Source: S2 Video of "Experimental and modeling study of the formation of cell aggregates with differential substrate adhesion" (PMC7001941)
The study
The authors seed cells of two glioma lines, F98 (rat) and U87-MG (human), on soft poly(ethylene glycol) (PEG) hydrogels with a stiffness close to that of brain (about 300 Pa). Some gels also contain poly(L-lysine), which makes them adhesive to cells. They film the cells over time and compare the recordings with mathematical models.

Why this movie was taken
It is the example recording for the U87 line; a companion movie shows F98. Cells were placed on the gel surface and quickly moved to the microscope. Imaging is differential interference contrast (grey, no fluorescent marker), 10x water-immersion objective, single panel. The paper describes one picture per minute; the movie covers the first 600 min. The file has 600 frames but only about 300 distinct ones, so the true frame spacing is unsure. No clock or scale bar is visible; the paper gives a mean U87 cell diameter of 21.1 µm. The caption does not say whether this gel contains poly(L-lysine).

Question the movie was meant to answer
How do U87 cells on a soft gel behave, individually and relative to one another, over the first hours after seeding?

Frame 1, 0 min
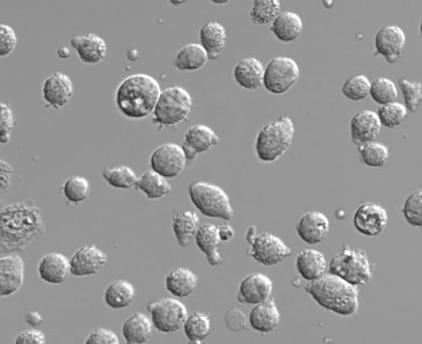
These U87-MG human glioma cells have just been seeded on a PEG hydrogel about as soft as brain, and most are still rounded, as expected for cells recently brought into suspension. In such a cell, actomyosin tension in the cortex pulls the surface toward a sphere. To spread and crawl, the cell must push out actin-driven protrusions, anchor them through integrins or other contacts, and pull. A soft gel resists that pull weakly, and bare PEG offers few binding sites; poly(L-lysine), if present here, would hold the negatively charged cell surface electrostatically. Neighbours offer another surface to grip, through cadherins and similar adhesion molecules, so the experiment tests whether cells spread and wander alone or gather together.

The cortex is already active in many cells: surfaces are rough with small blebs or folds, some cells bear short spikes, and several are pear-shaped or extend a blunt process, probably early attempts to polarise. One broad, flat cell with a ruffled margin and granular centre may have spread or may be damaged. Many cells are single, while others touch in pairs or short chains; one frame cannot say whether they adhere or merely settled together. A few vacuolated cells, a pale ghost-like disc and small fragments suggest some damage from handling, although the largest vacuolated cell is spherical and free of spikes, as a cell rounded for mitosis would also be.

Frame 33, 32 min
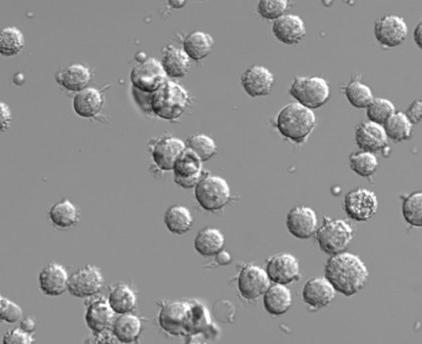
The cells are rounding up and gathering instead of spreading on the gel. Over half an hour, most pear-shaped and tapered cells pull in their blunt processes, so those were probably transient and not the start of polarisation, as I had suggested. The broad flat cell slides almost out of view by 8 min, so it was not firmly spread. Cortical tension seems to outweigh grip. Many rounded cells now bear thin spikes, probably actin-based filopodia, although some could be retraction fibres.

One cell most likely divides. The large, spherical, vacuolated cell furrows at 21 min and by 22 is two similar bodies, each about four-fifths of its diameter, as halving its volume predicts. Both throw out coarse blebs at 23-24, as is common around cytokinesis. Release of a tightly pressed or engulfed cell could look similar. The half holding the vacuoles then lifts out of focus against its neighbours.

Contacts form and are remodelled. One touching pair separates, and its larger member joins the big oval cell; another cell makes a triangle with two neighbours. Because neighbours move in different directions, common drift cannot explain this; filopodial capture followed by contraction is plausible. In several groups, cells that were in focus rise over neighbours, which fits cell-cell adhesion beating gel adhesion, but the molecules are unseen.

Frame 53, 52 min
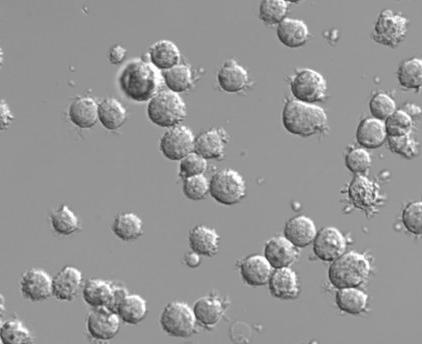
Neighbouring clusters are now merging, and the cells still show no spreading. The upper and central groups join end to end between 39 and 42 min. Fine spikes occupy the gap just before contact, which supports filopodial capture, though no pull is directly visible. Two lower groups also link into an arc.

Contacts hold yet remain mobile. The isolated pair turns through more than a right angle without separating, so its cells probably adhere rather than merely lie together. The granular cell, in contrast, touches one group, leaves it bearing long spikes, and reaches the end of another chain, so some contacts are reversible.

A single rounded cell travels nearly two diameters while a nearby one barely moves. Weak gel attachment could allow this, whether by active protrusion or local flow.

Several stacked cells have since settled side by side, while one large cell in the upper group remains raised. These cells had risen from the plane of the gel earlier, so their stacking is reversible and is not simply the result of one cell landing on another.

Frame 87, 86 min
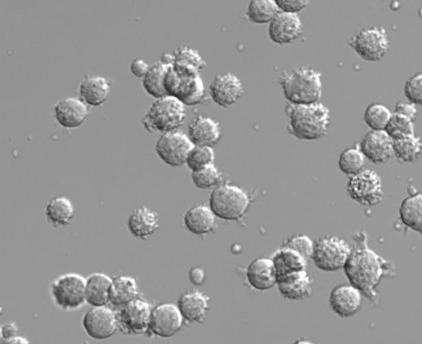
The cells keep gathering, but their contacts are still being made and broken. In the lower left, a cell pair joins the neighbouring group between 69 and 75 min, forming one chain. A single cell travels to the large cell at the tail of the central column and touches it by 86 min. That column opens at its upper junction around 63 min and closes again by 75, so the merger I described was not yet stable. Contacts are probably young and weak enough to be pulled apart, with spikes helping cells recapture each other.

Cells also move over neighbours: the raised cell crosses from one to another, and a small cell in the column overlaps its neighbour, then returns beside it. This adds to the evidence that climbing is real.

Elsewhere, one large pair now shares a broad, straight interface, consistent with strengthening adhesion. The large cell in the right-hand arc goes from round to angular, with tapered processes, so some gel grip is possible, though earlier processes proved transient.

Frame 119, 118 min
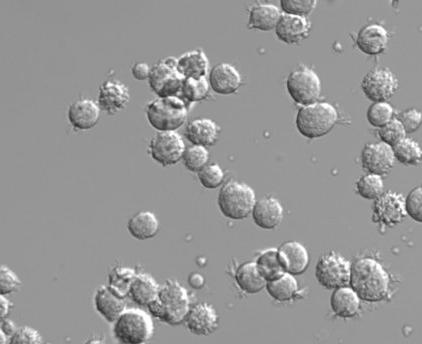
The cells are packing into denser clusters, mainly by moving around and over one another and hardly at all by spreading. The lower-left chain folds into a compact clump with one raised cell. At the tail of the central column, the small cell lifts out of focus at 97 min and passes to the opposite side of its large neighbour by 107 without evident separation. Such contacts probably turn over as the cell rolls or pulls itself along.

The lower-right arc breaks by 97 min, leaving a foursome and a trio that closes into a triangle, perhaps because cohesion within each outpulled the link between them. One lone cell travels about three diameters to the left-edge group, while another single hardly moves, which argues against uniform flow.

The angular cell loses its processes by 91 min, so any gel grip was brief. The large pair's broad interface has narrowed, weakening my case for strengthening adhesion. Both cells also turn from spiky to smooth, while one cell of the left pair roughens, so surface protrusions are reversible.

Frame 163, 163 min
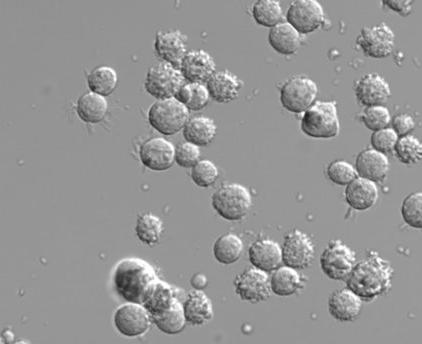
The cells keep trading neighbours, so adhesion here seems strong enough to form groups but too weak to fix them. The tail cell of the central column swings beneath its large neighbour by 125 min and by 133 bridges it to the lower foursome, which has relinked with the trio. By 140 it has left the large cell for the foursome, and the trio has separated; by 163 it stands alone. Competing pulls from opposite sides could produce such transfers.

The lower-left clump becomes more three-dimensional: a raised, out-of-focus cell moves around its margin, then sits against its top with several bodies overlapping. The upper group does the reverse, its stacked cells settling side by side, so the densification I described is not general.

In the large pair, one cell becomes angular, rounds up and turns angular again while keeping its partner, probably through cortical contraction or brief gel grip. The lone cell near the centre extends and loses spikes but barely moves, so protrusions alone do not ensure migration.

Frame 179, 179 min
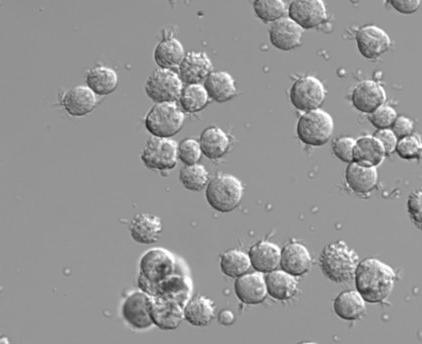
Cohesion gains over this quarter-hour: cells rejoin neighbours, and some groups tighten. The single cell that had left the central column reaches the lower foursome by about 171 min, making a compact five. The column's smallest end cell bears spikes facing the isolated large cell and touches it by about 171–174 min, again consistent with filopodial capture. Yet one cell beside the column leaves its large neighbour and stays with a small one, so exchange continues.

The right-hand group compacts: its lower trio draws toward the upper chain, and one cell partly overlaps another from 174 min. In the lower-left clump, the raised cell moves inward over the others, and a further cell lifts out of focus. Contractile pulling through adhesions would explain both, with the gel offering little hold.

Several cells turn from spiky to smooth, one in the five within about three minutes, while a column cell roughens. This probably reflects cortical actin reorganising membrane folds or blebs, since it involves neither spreading nor obvious swelling.

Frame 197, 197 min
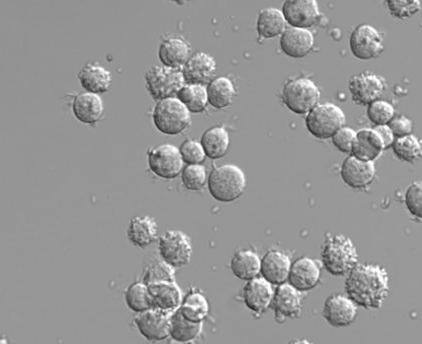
Raised cells are now coming down from the lower-left clump, and one extends the clump sideways. That cell moves out of focus toward the clump's upper edge, meets the nearby single cell by about 188 min, then settles into focus between them by 194. A second raised cell passes across the bottom of the clump to its far side. Stacking is therefore reversible, and the cells probably crawl or roll over one another through short-lived contacts.

Elsewhere links keep being exchanged. The large right-hand pair swings around and joins the neighbouring group by about 188 min, while the central column splits from the upper group by 182 and stays open. The isolated large cell shifts off its small partner, but a thin process joins it to another column cell from about 188 min, and it edges that way. This is my best evidence yet for protrusion-mediated pulling, though tension itself is unseen.

Several cells roughen or smooth within minutes, some switching back, suggesting ongoing cortical remodelling.

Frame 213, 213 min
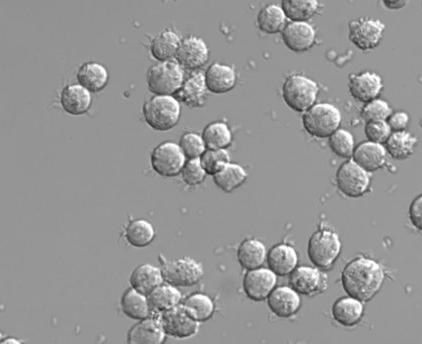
Another cell divides: the large, smooth cell beside the lower part of the central column splits in two, repeating the sequence seen at 21-24 min. It is almost spherical at 200 min and elongates by 202. By 205 two smaller, irregular bodies occupy its place, raising that group's count from five to six. The outer daughter throws out large blunt lobes at 208-210, then becomes angular by 213, while the inner one lies wedged among its neighbours. Cytokinesis driven by an actomyosin ring, followed by cortical blebbing, fits this speed, although chromosomes are unseen. Its earlier roundness was therefore probably mitotic, and the thin process may have been a retraction fibre, which weakens my pulling interpretation.

Elsewhere contacts still turn over. In the lower-right pair, the upper cell leaves its large partner by 205 min and stays beside the group of five, elongating as it smooths. The lower-left clump and right-hand group both unstack, their overlapping cells settling mostly side by side, while the clump's upper neighbour joins it and leaves a single cell behind.

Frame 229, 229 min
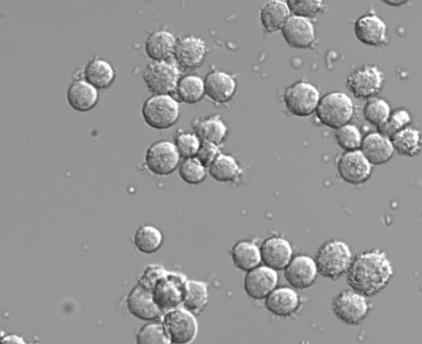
The lower-left clump stacks up again, so the unstacking I described was temporary. Its elongated, rough upper cell smooths and rounds by 216-221 min, then rises out of focus and moves inward, lying over its neighbours by 229. Cell-cell grip and cortical contraction probably carry it up, since the gel offers little hold, but a neighbour shifting beneath it could contribute.

In the lower right, the cell that had left its large partner rounds up by 218 min and touches it again by 224, now bridging it to the group of five. These three cells turn rough one after another, at about 218, 221 and 224 min. Contact-linked signalling is one guess, but coincidence is possible: in the upper group one cell smooths while its neighbour roughens, and the left pair's lower cell roughens and recovers within minutes.

The two presumed daughters stay in the central cluster. The outer one partly rounds, then tapers again with spikes on its free side, showing no sustained spreading.

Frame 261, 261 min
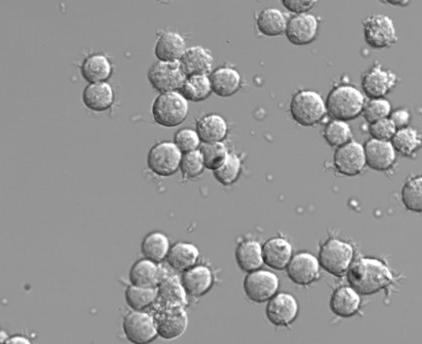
The lower-left clump opens into a larger, looser aggregate, with stacking and unstacking under way together. From 234 min its raised bodies move toward the upper and outer margins and settle in focus, while the single cell above joins by about 240 min. By 261 a rim of rounded cells flanks rough, out-of-focus ones still piled in the middle. Cells probably shift by weak, short-lived contacts, so recruitment does not require compaction.

Elsewhere contacts also rearrange. In the right-hand group, the large upper cell meets the small-cell chain as other links open, leaving a ring around a gap. The group of five loosens as its lowest cell keeps only one partner. The presumed outer daughter rounds, then overlaps its inner neighbour from 250 min.

The large lower-right cell smooths and tapers by 234 min, rounds somewhat by 250, then tapers again with long spikes on its free side. This is probably repeated, unsustained polarisation, perhaps with brief gel grip, since it stays with its neighbours.

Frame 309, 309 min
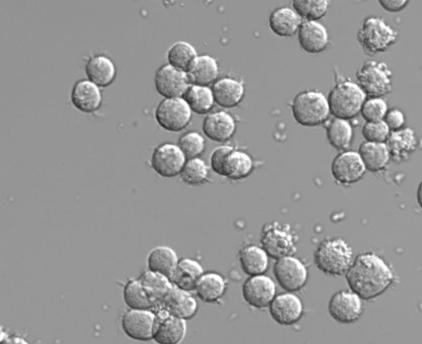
The aggregates become more compact by exchanging and dropping links. In the lower right, the bridge between the group of five and the trio opens between 293 and 301 min, and the five then closes up as its right-hand and lowest cells meet. Cohesion within each group probably outpulled the link, as in the earlier arc break. In the central column, one cell leaves its small partner and joins the upper group by 309 min, while the presumed daughters separate from the chain as an overlapping pair. The lower-left clump stays stacked.

A lone cell at the upper right repeats a sequence: rough at 261 min, smooth at 269, tapered at 277, rough again by about 282-284, then smooth, tapered at 301-303 and rough at 305-309. This suggests recurring cortical contraction and relaxation. At 282-284 it has no visible neighbour contact, so contact-linked signalling is not required for roughening; in the next bout it meets the rough cell below at about 305-307 before drawing away, so contact could have contributed then. The top cell of the five likewise tapers before roughening, so tapering may belong to this cortical cycle and not be failed migration, as I had supposed.

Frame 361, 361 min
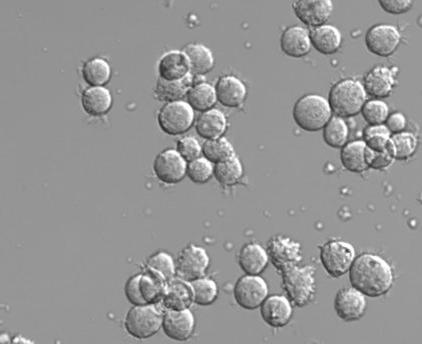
The central aggregates have rejoined by reorienting a stacked pair. The presumed daughters regain contact with the lower column by about 318 min, overlap again at 335, then swing end to end by 344, with the upper one touching the upper group. The pair now bridges both groups, again consistent with strong cell–cell cohesion through movable contacts.

Stacking continues elsewhere. In the upper group, the top cell climbs over its neighbours by 318 min and remains raised; the right-hand group's lower end contracts into an overlapping pile. With weak gel attachment, pulling on neighbours could lift cells this way.

Cortical roughening is less regular than I proposed: the lone upper-right cell smooths by 318 min, then tapers and rounds without visibly roughening again in these samples. The top cell of the five stays rough throughout. Its neighbour tapers at 352 and is rough by 361, so tapering can precede roughening, but the shared cycle is doubtful.

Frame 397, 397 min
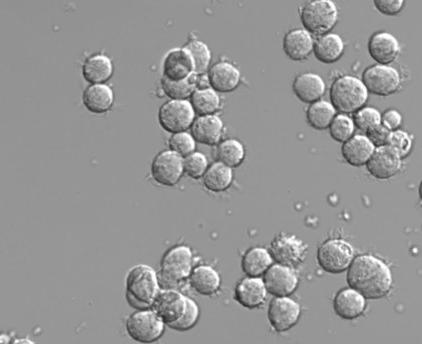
Another cell divides: the large, smooth, spherical cell at the outer edge of the right-hand group furrows at about 383 min and is two bodies by 384-385. The daughters first press together as flattened ovals, without the coarse blebbing of the earlier divisions, then round up by 391-397 and stay in contact with each other, the inner one still joined to the group. Cytokinesis fits this speed, and division adds to the clusters alongside capture, with no spreading on the gel.

The lone upper-right cell is rough at 367 min and smooth by 373, so I dismissed recurrence too soon; such brief episodes are easily missed. The neighbour below also smooths by 373 and touches it by 397. In contrast, the top cell of the five stays rough, perhaps from persistent blebbing or injury, though it does not fragment.

Rearrangement continues: the five close their gap by 385, while the lower-left clump loosens into overlapping bodies and the central column's lower end opens around a gap, consistent with strong but movable contacts.

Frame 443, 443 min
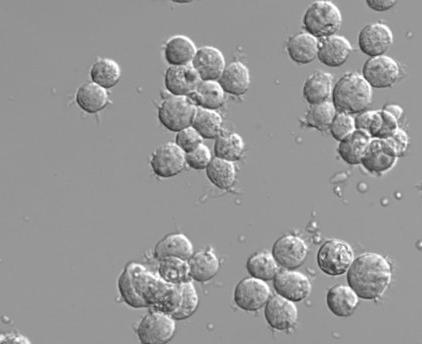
The cells tighten some groups and unstack others, and this interval shows that cortical roughening can be fully reversible. The top cell of the five smooths by 412 min and stays intact, so injury, which I had offered as one explanation for its long roughness, now looks unlikely. The lowest cell roughens by 405 and smooths by 420, then sits against a second member of the group. The two upper-right cells are both rough at 412 and smooth at 420. Bouts of blebbing or membrane folding, driven by cortical contraction, fit these recoveries.

The upper group's raised cell settles beside its neighbours by 412, whereas the right-hand group's lower end piles up by 420. Two small cells in the lower column press into what looks like one elongated body at 435, then reappear as two by 443, so this was close apposition or overlap, not fusion.

The left pair pivots without separating. In the lower-right trio, the upper cell becomes coarsely vacuolated, possibly from stress.

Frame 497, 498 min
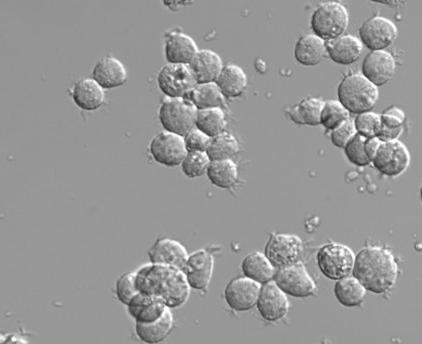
The cells keep closing gaps within groups while the lower-left clump rebuilds its stack. There, a broad raised body covers its neighbours by 462 min; the bodies lie mostly side by side at 489, and by 498 a large cell again overlaps several others. Stacking thus looks like a continuing exchange of positions, probably driven by cell-cell adhesion and contraction with little hold from the gel. The clump's right-hand cell turns from round to wedge-shaped between 489 and 498, with spikes on its free side, perhaps another brief polarisation.

The lower-right trio closes into a triangle, and the central column seals its lower gap, consistent with cohesion. The right-hand group does otherwise: two cells beside its large member lose contact with it and swing into an outward chain.

The vacuolated trio cell remains intact, so any stress has not been visibly lethal. The top cell of the five is rough again from about 462 min, a further reversal of its cortical state.

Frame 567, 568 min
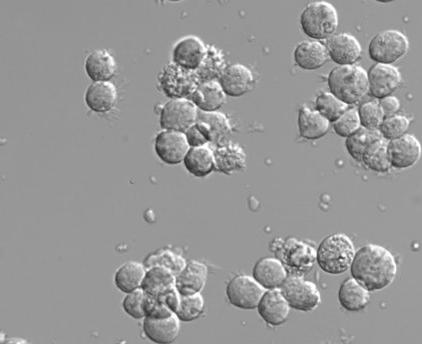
Cells keep pulling separate groups together, while several enter a stronger, longer-lasting form of surface blebbing that may signal injury. In the upper group, the vacuolated cell lifts and roughens by about 521-533 min and becomes covered in coarse lobes; its upper-right neighbour follows by 545, and both remain lobed at 568. The top cell of the five turns coarse, then sheds or extends round blebs around irregular contents by 568. Cortical contraction detaching membrane would produce blebs, and apoptosis is possible, but recovery cannot be excluded. My statement that injury looked unlikely in that top cell was premature.

The two cells at the column's tail lose the cleft between them at about 554-560 min and share one smooth, spiky outline by 565; within the next minute or two this becomes a compact, rough body while a small neighbour lifts out of focus. Fast cortical contraction would explain the collapse, but whether one cell slid over the other or the two fused is unclear.

Contacts meanwhile tighten: the right-hand group's outward chain folds back by 521, and its upper trio meets the large cell by about 545. The trio's vacuolated cell now bridges to the five. The lower-left clump reshuffles but stays stacked, with no sustained spreading anywhere.

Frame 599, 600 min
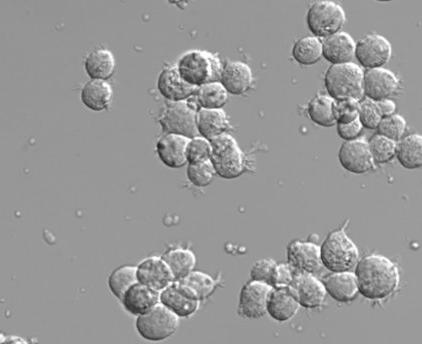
The cells suspected of injury stay intact and partly recover, so apoptosis, which I raised at 568 min, now looks less likely. The lobed left cell of the upper group smooths by about 580-583 min, roughens again by 588-595 and is smoother once more at 600. The rough body at the column's tail smooths from about 593 and regains spikes on its free side, but only one outline is distinguishable where two cells lay before, so overlap or fusion remains possible. The top cell of the five releases a few vesicles that drift away, yet keeps a rounder body with fewer blebs. Blebs probably retract as actin rebuilds the cortex beneath the membrane. The upper group's other lobed cell is partly covered, so its fate is unclear.

Within the five, the smooth, spherical upper cell elongates at about 581 min and gives way to two smaller bodies by 582-583, probably another division.

The trio closes against the five by 600 min, while its vacuolated cell becomes teardrop-shaped with a long process on its free side. The lower-left clump and right-hand pile open mostly side by side. After ten hours these cells remain cohesive but mobile, with no lasting spreading on the gel.

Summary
On this brain-soft gel, U87 cells stay rounded and grip one another more effectively than the substrate. Cortical tension probably keeps them round, while thin spikes, cell–cell adhesion and contraction gather them, though no force or molecule is visible. At 0 min, singles and pairs are common. Most early blunt processes retract by 32 min, and groups merge from about 39 min. Separate cells or groups in view fall from about 23 at 0 min to 11 at 118 and about five from 309, while the area covered by cells changes by less than a tenth. Contacts keep turning over: cells pivot, swap neighbours, and climb onto or off one another. The lower-left clump restacks at 229 min, loosens by 261 and reshuffles repeatedly afterwards. The central groups split by 182 min and rejoin by 344. Division most likely adds a cell at 21–22 min, clearly does so at about 202–205 and 383–385, and probably again at 581–583. Surfaces repeatedly roughen and smooth, including heavy blebbing around 521–568 min from which affected cells partly recover. By 600 min nearly every cell in view belongs to one of four aggregates or a persistent pair.

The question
The movie answers this partly. Individually, U87 cells remain rounded, extend short-lived spikes or tapers, and move unevenly, without sustained spreading; in other work, glioma cells on matrices as soft as brain were also rounded and failed to migrate productively (discussed in PMC2944843). Relative to one another they aggregate: singles at 0 min become clusters by 118, and larger groups by 397 and 600 min. These groups rearrange internally, so cohesion is strong but contacts are mobile. In the companion F98 movie cells also gather, and by 300–400 min some groups are compact enough that single cells are hard to tell apart, whereas most U87 outlines stay distinct. Different directions of movement among neighbours, and a lone cell that barely moved, argue against uniform drift alone, but local flow, settling and chance collisions could contribute. The movie cannot show whether cells attract one another at a distance, which molecules bind them, or whether poly(L-lysine) matters. One field gives no measure of variability.

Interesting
1. Cells switch between rough and smooth surfaces, sometimes within minutes, and one lone cell did so at 282–284 min without visible contact. This could reflect bouts of cortical contraction and blebbing or folding of spare membrane. The switching is certain; its mechanism is not. Image F-actin, myosin and membrane, and inhibit myosin II or ROCK, with a death marker.

2. Cells divide while neither they nor their neighbours spread. Proliferation may therefore need little gel grip, perhaps with support from neighbours. I am confident of two divisions and fairly confident of the first (21–22 min) and last, although chromosomes are unseen and release of a tightly pressed cell could mimic the first. Label histones and compare division rates of single and clustered cells, with and without poly(L-lysine).

3. Cells climb over neighbours and come down again, so flat clusters and piles interconvert. Aggregates might behave like a fluid, with cell–cell grip exceeding gel grip. The overlap is clear; active climbing is only probable, and two cells that came to share one outline near 560 min may have overlapped or fused. Use three-dimensional imaging, a membrane label, cadherin blockade and traction measurements.

